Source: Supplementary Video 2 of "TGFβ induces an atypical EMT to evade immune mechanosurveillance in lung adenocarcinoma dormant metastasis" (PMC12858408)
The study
The authors use lung adenocarcinoma cells selected in mice for the ability to stay dormant after spreading. They treat them with TGFβ and examine cell shape, the actin cytoskeleton, stiffness and interactions with cytotoxic lymphocytes.

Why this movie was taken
It is a live view of a killing assay in culture. Human H2087-LCC cancer cells were kept in TGFβ for 5 days, which gives a mixture of elongated and round cells, then labelled with CellTracker Green CMFDA (green). IL-2-activated mouse natural killer (NK) cells, which were not given the green label, were added at four per cancer cell. Propidium iodide in the medium (red) stains the DNA of dead cells. Single panel, transmitted light with fluorescence overlaid; the field includes a round and an elongated cancer cell. Epifluorescence, ×10 objective, one frame every 6 min for 5 h; clock in HH:MM at upper left. The caption gives a 50 µm scale bar, but none is evident in the two frames checked.

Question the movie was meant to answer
What happens to cancer cells of each shape when NK cells are present, and when?

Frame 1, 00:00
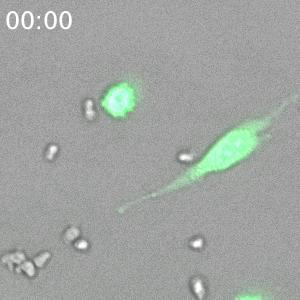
Two lung cancer cells that share a dormancy-selected origin but differ in shape after five days of TGFβ are about to be tested by natural killer cells. In many epithelial cancers, TGFβ drives an epithelial-to-mesenchymal transition in which actin assembles into stress fibres and the cell spreads and lengthens. The spindle cell here, with its long thin processes anchored at either end, fits that state; the compact cell with a ruffled or blebbed edge is rounded and probably less spread. An NK cell normally crawls over a target, weighs activating against inhibitory ligands, and, if triggered, builds a synapse and releases perforin and granzymes. In other tumour cells, perforin forms pores more readily when the target is stiff and poorly when it is soft (PMC10869718), so a target's cytoskeleton could affect its fate.

Both cancer cells start with intact membranes, because no propidium iodide marks either nucleus. CMFDA identifies them as cancer cells, but it becomes bound to thiols inside the cell, so its presence alone is weak evidence of life. The round cell's stronger signal probably reflects its thickness rather than better health. The small unlabelled NK cells are mostly scattered, with some clustered, and several are elongated, as motile lymphocytes often are. One lies beside each cancer cell, but proximity alone does not show a synapse. Killing has not visibly begun.

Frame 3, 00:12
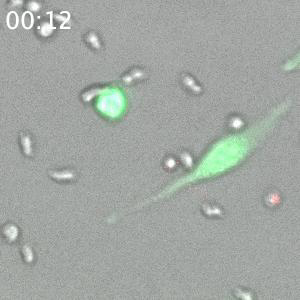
The NK cells are searching the dish and have begun to engage the round cell. An elongated NK cell lies pressed against the round cell's margin at both 00:06 and 00:12. A small NK cell also touches the opposite edge at 00:06 but has gone six minutes later, when another reaches the margin near the elongated one. Contact lasting at least six minutes is long enough for adhesion and perhaps synapse formation, although NK cells move too far between frames to be sure it is the same one. The target's ruffled edge has become smooth, which may mean its cortical actin has rearranged or its protrusions have withdrawn, though a focus change could contribute.

NK cells also visit the spindle cell: one is near its far process at 00:06, and others sit close to its flanks at 00:12. None yet shows clear, sustained attachment, and the cell stays elongated. Both cancer cells retain CMFDA and exclude propidium iodide, so neither has been visibly lysed. The small propidium iodide-positive cell away from the targets lacks CMFDA and is probably a dead NK cell.

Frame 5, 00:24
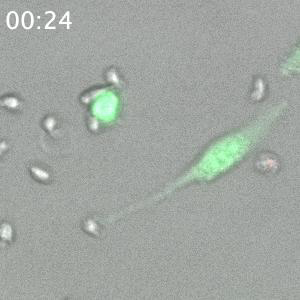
The NK cells are accumulating on the round cancer cell and holding on. The elongated NK cell lies along the same part of its margin at 00:12, 00:18 and 00:24, which strengthens the case for one stably attached cell. By 00:18 one NK cell touches the target near this first contact and another sits on the opposite side, and NK cells occupy both places at 00:24. Moving lymphocytes must stop to build a synapse, so this arrest probably reflects firm integrin adhesion and activating signals, but perforin release cannot be seen. The target still retains CMFDA and excludes propidium iodide, so any attack has not yet broken its membrane.

NK contacts with the spindle cell look briefer: those on its flanks at 00:12 are gone by 00:24, when another lies near a process tip. The strongly propidium iodide-positive cell near the round target at 00:18 lacks CMFDA and is gone six minutes later, so it is probably a drifting dead NK cell rather than a killed target.

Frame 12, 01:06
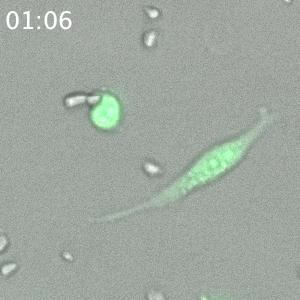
The round cancer cell is withstanding a prolonged NK-cell attachment without detectable lysis. An NK cell stays spread along the same part of its margin through 00:54, while the NK cell at the adjacent edge is gone by 00:36 and the one on the opposite side by 00:48, so the earlier accumulation has not continued. By 01:06 the contact has changed: a short NK cell still indents the target's margin, and an elongated one extends outward from it. This could be a second NK cell arriving, or the original one pulling away. The target still retains CMFDA and excludes propidium iodide, but sublethal injury or early apoptosis could precede membrane rupture.

NK cells touch or pass close to the spindle cell's body and upper process at 00:30 and 00:36 but do not stay. The spindle cell is probably migrating: its upper process retracts and narrows while its body shifts toward the longer process, suggesting live actomyosin contraction and adhesion turnover.

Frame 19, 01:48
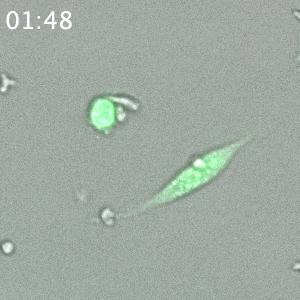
The NK cells have now formed a sustained contact with the spindle cell while keeping hold of the round one. One reaches the spindle cell's flank at 01:24, and an NK cell sits on its body from 01:30 to 01:48, so the earlier pattern of only brief visits no longer holds. Another is on the long process by 01:30, more gather there at 01:36, and one remains. That process thins to a thread as the cell shortens toward its body, suggesting actomyosin contraction and lost adhesion. NK attack could drive this, but so could ordinary retraction: in a companion movie without NK cells, a TGFβ-treated cell of this line also extends and withdraws its processes repeatedly.

On the round cell, NK contact moves from one side to the other. A bright NK-like body presses into the margin at 01:18, lies within the target's outline at 01:24 and appears at the far side by 01:30–01:36, so a lymphocyte probably crawled over or under the target while staying attached. Small protrusions at its edge by 01:42 may be blebs, an early sign of injury, or a return of its earlier ruffling.

Both targets retain CMFDA and exclude propidium iodide. The material positive for both that appears briefly at the field's edge is probably another cancer cell, already dead.

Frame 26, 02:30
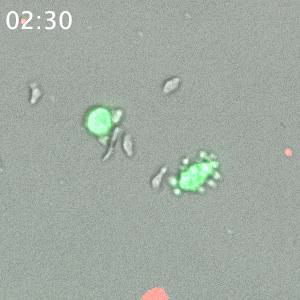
The spindle cell has begun to die, with a sudden collapse that looks like apoptosis triggered by NK cells. An NK cell occupies its flank through 02:12 and is gone by 02:18, while another sits at the base of the long process. At 02:18 the cell is still elongated, though its processes look thin and beaded. By 02:24 it has lost both, shortened by about a third and blebbed all around, with an NK cell touching one end; by 02:30 that end appears free. A TGFβ-treated cell in a companion movie without NK cells rounds over many hours without such blebbing, so ordinary rounding fits poorly.

Granzymes delivered through perforin probably activated caspases, although NK death ligands can also do so and account for a sizeable share of killing in other epithelial cancer lines (PMC8323222). In other cells, caspases cleave ROCK1, driving the forceful actomyosin contraction and blebbing of apoptosis (PMC8087448). The cell retains CMFDA and excludes propidium iodide, so its membrane has not visibly ruptured.

An elongated NK cell stays almost still beside the round cell from 02:00 to 02:30. By 02:06 the target has a small lobe next to it, which persists, so its surface responds or is injured locally. Its body keeps its shape and excludes propidium iodide, and its protrusions have not become widespread blebbing, which weakens the injury reading.

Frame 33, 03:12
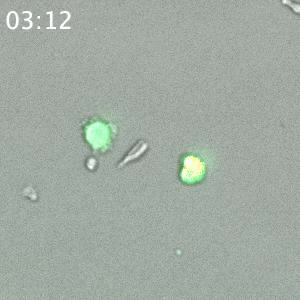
The dying spindle cell has now lost its membrane barrier, completing the first visible kill. Its coarse blebs break into finer projections by 02:36–02:42. A trace of propidium iodide may be present at 02:48 as one end bulges; it is unmistakable by 02:54, strong by 03:00 and spreads further through the rounded body. Lysis therefore follows the collapse by about 25–35 minutes, an order that fits apoptosis progressing to secondary necrosis better than immediate perforin lysis. When NK cells kill another epithelial cancer line by the necrotic route, propidium iodide enters within a few minutes of synapse formation and actin loss (PMC8323222). In other cells, cleaved gasdermin E or NINJ1 can cause late rupture. An NK cell touches the corpse at 03:00, too late to have started its death.

CMFDA remains in this permeable cell, probably bound to protein thiols.

The round cell is still surviving. The elongated NK cell held at its margin swings outward, keeps only its tail there at 02:54 and 03:00, and has detached by 03:06; other NK cells touch the target briefly at 02:54 and 03:00. Its fine edge projections are already present in places before this detachment and surround more of it by 03:06, perhaps as filopodia or retraction fibres. It admits no propidium iodide, so it is not lysed, but delayed death remains possible.

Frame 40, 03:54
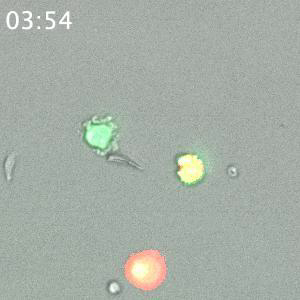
The round cancer cell remains unlysed but its surface is becoming increasingly active, and an NK cell has returned to its edge. The fine projections grow into irregular, curled lobes around much of the margin by 03:54, while the body becomes more angular. These fit ruffles or blebs better than filopodia or retraction fibres. Actin-driven ruffling, like that at the start, would mean a living cortex; blebbing from caspase-driven contraction would mean delayed granzyme injury. The margin has been active for over 40 minutes without propidium iodide entry or the spindle cell's sudden collapse, so death is not established.

An elongated NK cell, probably the one that detached, lingers nearby until 03:36. By 03:42 it has turned to put one end against the target's fringe of projections, and it stays there through 03:54 without clearly reaching the body.

In the spindle cell's corpse, propidium iodide now fills almost the whole body, probably as nucleic acids become more accessible or spread. Other cancer cells are dead too: large propidium iodide-positive bodies at 03:42 and 03:54 also carry CMFDA, and at 03:48 a lobed, CMFDA-bright cell drifts through with only a spot of propidium iodide. These have come loose from elsewhere, so their original shape and the cause of their death are unknown. Smaller bodies without CMFDA are probably dead NK cells.

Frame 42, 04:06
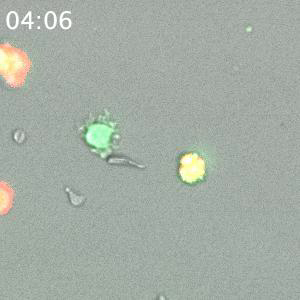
The round cancer cell is still holding out while its surface keeps remodelling and an NK cell keeps one end at its fringe. The curled lobes of 03:54 change shape and place by 04:00, and by 04:06 many have become thin, ragged projections, with a few rounded knobs. Such turnover needs ATP and a working actin cortex, and the spiky forms fit ruffles or filopodia somewhat better than the spindle cell's all-round blebbing. Early apoptosis is also energy-dependent, though, and blebs can grow and retract within six minutes, so delayed granzyme injury remains possible. The cell excludes propidium iodide and its body has not collapsed.

The NK cell has now stayed for about 24 minutes with its blunter end at the target's projections and its thin tail trailing. At 04:06 it meets the target only through one such projection, so prolonged proximity is clear but a lytic synapse is not. Another NK cell comes near without visibly attaching.

The spindle cell's corpse stays rounded and propidium iodide-positive. Two more bodies positive for both dyes at the field's edge at 04:06 are probably dead cancer cells adrift.

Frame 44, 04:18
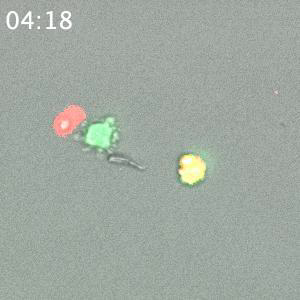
The round cancer cell still excludes propidium iodide and keeps remodelling its surface, while the NK cell beside it is parked rather than pressing an attack. At 04:06 the two meet through a projection at the target's edge. By 04:12 that projection has shortened, leaving a narrow gap from the target's body, and the NK cell does not follow. It keeps almost the same place and shape through 04:18. It may be anchored to the substrate or by fine threads too thin to resolve, or it may have become unresponsive.

The target's ragged projections thicken into knobs and lobes, then regroup unevenly around an angular, uncollapsed body. This continued turnover shows an active cortex but still cannot separate ruffling from slow blebbing.

The propidium iodide-positive body beside the target at 04:18 lacks CMFDA and was absent six minutes earlier, so it is probably one drifting dead NK cell, with its second lobe an optical glow, and not lysis of the target. The spindle cell's corpse is essentially unchanged.

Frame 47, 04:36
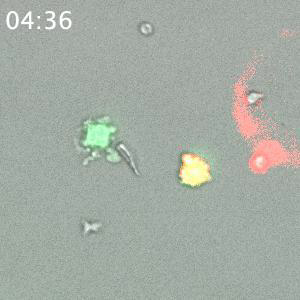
The round cancer cell is still alive by the propidium iodide test, but its surface now looks more like dynamic blebbing. At 04:24 it pushes out a rounded, CMFDA-filled knob. By 04:30 this is replaced by smaller lobes, and by 04:36 a broad, paler lobe and ragged extensions have formed on the side toward the NK cell. Cytoplasm filling a rounded protrusion fits pressure-driven blebs better than thin filopodia, though ruffles probably contribute. Healthy rounded cells can bleb too, so delayed granzyme injury remains unproven.

The NK cell is no longer still: it pivots by 04:30, and its blunt end comes to lie close to the new lobe by 04:36, perhaps making renewed contact.

The spindle cell's corpse becomes knobbly, then angular, probably passive deformation or breakup of a permeable cell. The propidium iodide-positive trail appearing at 04:36 lacks CMFDA and ends at a compact body, so it is probably DNA spilled from a drifting dead cell, or that cell's blur as it moved, and comes from neither target.

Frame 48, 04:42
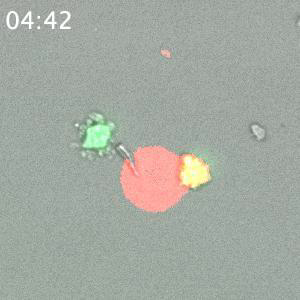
The round cancer cell is now blebbing around most of its margin, while its membrane still keeps propidium iodide out. The broad lobe facing the NK cell and the ragged extensions seen at 04:36 have given way to smaller, mostly rounded knobs, with a larger cluster on the opposite side. In other cells, such blebs form when actomyosin pressure detaches membrane from the cortex, then shrink as actin reassembles beneath them. The wider spread makes delayed granzyme injury somewhat more plausible, but the body stays angular, without the spindle cell's abrupt collapse. The knobs hold little visible CMFDA, probably because they are thin.

The NK cell barely moves. With the lobe beside it gone, its blunt end lies near the target's fringe, so renewed contact remains unproven.

The large propidium iodide-positive disc beside the spindle cell's corpse is probably a dead cell floating out of focus: it lacks CMFDA, was absent six minutes earlier, and the corpse and NK cell keep their outlines. It is not a new kill.

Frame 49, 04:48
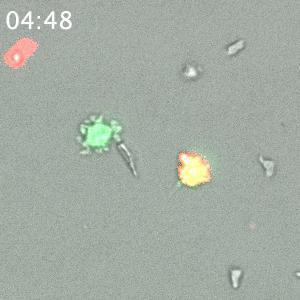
The round cancer cell keeps blebbing and still excludes propidium iodide, and its own protrusions have now probably restored contact with the NK cell. The knobs regroup within six minutes: the cluster on the far side breaks into smaller pieces, while a larger one grows toward the NK cell, its last knob reaching the blunt end. The NK cell has straightened slightly but not advanced, so the target appears to have closed the gap. Touch through a bleb need not form a lytic synapse.

Several knobs now hold visible CMFDA, consistent with cytoplasm being pushed into them by cortical pressure. The body is somewhat less angular but has not shrunk abruptly as the spindle cell did. Ongoing turnover implies a working cortex, yet delayed granzyme injury remains possible.

The large propidium iodide-positive disc has gone, supporting a drifting dead cell. The spindle cell's corpse changes outline only slightly, while other NK cells appear elsewhere without touching either target.

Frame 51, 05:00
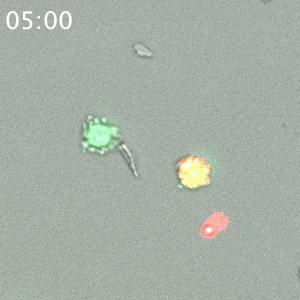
The round cancer cell reaches the end of the five hours unlysed, still excluding propidium iodide and still blebbing. By 04:54 it has pulled back or reshaped the knob that reached the NK cell, and by 05:00 short knobs ring most of its margin around an uncollapsed body. The contact at 04:48 was therefore brief at most: the NK cell's blunt end stays close to the fringe without advancing. Bleb turnover suggests a contractile, energy-supplied cortex, but delayed apoptosis after the movie ends remains possible.

The spindle cell's corpse becomes rounder and knobbly, probably passively. The propidium iodide-positive body near it lacks CMFDA and is probably drifting dead NK material.

Overall, the spindle cell collapsed by 02:24 and became clearly permeable by 02:54, while the round cell outlasted longer NK contact. This would fit easier perforin killing of a stiffer or tenser cell, if the spread spindle cell was one, but neither tension nor actin was imaged here and one cell of each shape cannot establish the cause.

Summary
NK cells crawl over targets, attach and, when triggered, deliver perforin and granzymes; CMFDA marks the cancer cells, and propidium iodide enters once a membrane fails. At 00:00 both the round and the spindle cancer cell exclude propidium iodide. NK cells engage the round cell from 00:06–00:12 and maintain contact, at changing sites, until about 03:00. The spindle cell receives mostly brief visits until NK cells settle on its flank and long process from 01:24–01:30. Its long process thins by 01:48, then between 02:18 and 02:24 the cell loses both processes, shortens by about a third and blebs. Propidium iodide may begin at 02:48, is clear by 02:54 and strong by 03:00, so apoptosis followed by secondary lysis is likely. The round cell's long-attached NK cell detaches by 03:06; one returns around 03:42 and then stays at the fringe of projections with uncertain contact. The round cell's surface becomes ragged and blebs to 05:00, but it neither collapses nor admits propidium iodide. Other dead cancer cells, positive for both dyes, drift past at 01:12 and from 03:42 to 04:06; their original shape is unknown.

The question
The movie answers this partly. For these two cells the outcome is clear: the elongated cell dies, collapsing by 02:24, roughly an hour after sustained NK contact began, and becoming clearly permeable by 02:54. The round cell survives all five hours by the propidium iodide test, despite earlier and longer contact. The frames at 01:06, 02:18–02:24, 02:48–03:00, 03:54 and 05:00 show this. Lack of NK contact therefore does not explain the round cell's survival. The companion movie offers one TGFβ-treated cell without NK cells: it withdraws and regrows processes, becomes round gradually over about 11 hours and stays mostly smooth for the next day, without an abrupt blebbing collapse. This supports an NK effect on the spindle cell, but it is a single, separately filmed cell. The movie cannot show whether shape, stiffness, ligands or chance decided the outcome, since only one cell of each shape is followed, there is no matched NK-free control and granule release is not seen. The round cell's late blebbing also leaves delayed death possible.

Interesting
First, the spindle cell collapsed about 25–35 minutes before propidium iodide entered, so propidium iodide probably dates rupture rather than the lethal hit. In another epithelial cancer line, necrotic NK killing admits propidium iodide within a few minutes of synapse formation (PMC8323222). I am fairly confident of the order, less so of apoptosis or of granzymes rather than death ligands as the trigger. A caspase-3 reporter, caspase inhibitors and granzyme B-deficient NK cells would test it.

Second, the round cell's surface activity began under attack: small protrusions by 01:42, a lobe beside the attached NK cell from 02:06, then spread around the margin after that cell left by 03:06, with blebs turning over until 05:00. The rounded cell in the companion movie stays mostly smooth, so NK exposure may contribute. Sublethal injury, membrane repair or ordinary cortical blebbing could each explain it; my confidence in any one is low. In other lines, blebbing and lamellipodia made targets more prone to necrotic NK killing (PMC8323222), which makes this blebbing survivor notable. Longer imaging with calcium, caspase and F-actin reporters, plus matched cells without NK cells, would separate them.

Third, an NK cell appeared to indent the round cell at 01:06, suggesting a target that yields under load. Overlap in projection could mimic this, so confidence is low to moderate. Softening other tumour cells limits perforin entry (PMC10869718). Confocal imaging of the contact, traction or tension probes, and perforin-pore sensing after stiffening or softening the cortex would test whether yielding limits killing here.

